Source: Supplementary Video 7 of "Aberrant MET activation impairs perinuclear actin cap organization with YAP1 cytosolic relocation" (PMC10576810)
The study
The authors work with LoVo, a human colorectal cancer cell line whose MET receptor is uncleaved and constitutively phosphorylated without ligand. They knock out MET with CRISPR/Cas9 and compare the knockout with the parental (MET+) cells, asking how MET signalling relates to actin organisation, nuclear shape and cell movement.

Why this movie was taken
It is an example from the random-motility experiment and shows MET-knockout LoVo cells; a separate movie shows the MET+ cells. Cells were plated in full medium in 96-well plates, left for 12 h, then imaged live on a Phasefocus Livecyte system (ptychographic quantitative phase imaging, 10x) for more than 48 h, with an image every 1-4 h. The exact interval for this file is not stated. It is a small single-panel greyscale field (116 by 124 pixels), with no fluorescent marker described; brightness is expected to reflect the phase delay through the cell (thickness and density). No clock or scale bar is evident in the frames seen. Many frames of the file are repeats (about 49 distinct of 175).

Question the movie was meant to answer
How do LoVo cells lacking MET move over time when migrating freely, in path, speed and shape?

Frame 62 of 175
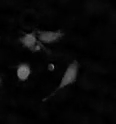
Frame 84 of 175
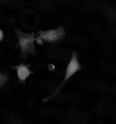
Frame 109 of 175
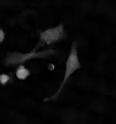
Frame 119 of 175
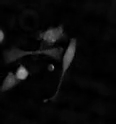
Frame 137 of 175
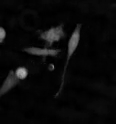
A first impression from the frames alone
The tail tip slips to about where the tail was already kinked, as if to a second anchor. Seen: at about 109-119 the tail runs from the body to a kink and then bends sharply to the anchored tip. When the tip finally slips, it is next seen (128) close to the earlier kink site, and the tail is straight. Known: a tensed tail should be straight between its anchors, so a lasting bend implies slack or lateral attachment. Inference: the rear may hold at discrete sites laid down as the cell turned, and stepwise slipping would then be release of one site and capture at the next. This is more specific than general slow release. The positional match is judged by eye from the displayed frames.

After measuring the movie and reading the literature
Slipping cell tail stops at its own bend
In one crawling colon cancer cell, the long trailing tail stayed bent at one spot for many images, and when its tip came loose it moved to within about a pixel of that spot and paused, as though a second attachment might lie there.

The tests that would show a second anchor (an adhesion marker, cutting the tail, minute-scale imaging, more tails) could not be run. What follows is one tail of one cell.

After the lower cell divides, one daughter crawls up and right and drags a long thin tail. Its tip holds one place from about frame 59 to 119 while the body leaves it behind. The first reader saw that the tail was bent, and that the slipping tip came to rest near the bend.

The pixels support this. There are 49 distinct images, and the background moves by about a pixel or less, by a method that recovered a known shift. In the 12 images from 84 to 123 the corner stays near (55, 95), creeping about 3 px in all, while its angle sharpens from 19 to about 45-50 degrees. Between 123 and 126 the tip jumps 7 px, then sits for three images within 1 px of the sharpest bending in the last three images before the jump.

Several measurements weaken a neat anchor-to-anchor story. The tip was already creeping before the jump. The tail is straighter afterwards but still bends 21-27 degrees, and that new bend held the tip for only one image. A later slip ended at a bright node seen beforehand in 130, 134 and 141 but not 137, and it first rested 3-5 px short of it. So one stop of this tail matches well and a second matches loosely; both were chosen after looking.

The simplest explanation is an attachment along the tail, so that losing the outer hold passes the load inward. That rears can release abruptly is established. The idea that the site was laid down as the cell turned does not fit the kink: the tail first ran a few pixels above that spot and moved sideways onto it only from 84, away from the line between tip and body. That looks like a later lateral attachment, on ground the daughter covered just after division. Whether deposited matrix helped (compare PMC8257581) cannot be told.

None of the 3 other movies opened shows a comparable tail, so nothing can be said about MET. The paper uses this movie for tracks and speed; the passages and figures I opened do not discuss tails. The nearest paper opened, PMC7463699, covers rear adhesion and tail retraction in phase images. What is left as new is a single case of a tip stopping at its earlier bend: real, modest and without a repeat.

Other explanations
1. Distributed drag along the tail, stopping by chance near the bend (about 25%). For: creep before the slip, curvature after it, the unheld bend at 141. Against: stop within 0.9 px and three-image dwell.
2. Slack or lateral growth, with the thin distal piece resorbed to the thicker part (about 12%; may coexist). For: peak signal at x=54 rises from about 5 to 24 between 73 and 105, and the tail moved away from the chord. Against: the bend sharpens as the neck advances (104-123), which indicates pull.
3. Debris or substrate relief as the anchor: counted within the 60%, since the anchor need not be a focal adhesion. No object is visible there once the tail has gone (signal 0-2 from 141), but a thin one would not show.
4. Drift, splicing or compression artefact (about 3%): for the slip, excluded by background registration and the steady bead (about 51.7, 66.5) through 137.

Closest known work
Nearest opened: PMC7463699 (keyword passages), quantitative phase imaging of fibroblast rears; it covers stable rear adhesions, adhesion sliding and tail-retraction failure. Same: phase-imaged tails held by rear adhesion. Left as new: a single case of a tip stopping at an earlier bend of its own tail, not described in the passages read.
PMC9786993 (opened, keyword passages): integrin-rich attached swellings at tips and branch points of retraction fibres. Same: discrete attached sites along a trailing process. Differs: no tip relocation in the passages read.
PMC8257581 (opened, keyword passages): long-lived footprints that ease adhesion; concerns whole-cell paths, not tails.
PMC10881163 (abstract only): irregular, abrupt retraction of fibroblast narrow trailing edges.
PMC5674152 (abstract only): integrin-ECM pairing at fibre tips and intersections.

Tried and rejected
First automatic tip and chord tracing lost faint tails in frames 66-80 and was replaced by a lower-threshold ridge trace; fits in 69-80 remain weak. Single-bead drift correction was rejected because the bead moves at 141-159 while the background does not. Video 6 (MET+, rounded cells without long tails), Video 8 (TPR-MET, short straight tails) and Video 5 (rounded cells, different optics) gave no eligible tail. Literature searches for stick-slip rear release and kinked tails returned no direct match; classical rear-detachment papers may lie outside this search.

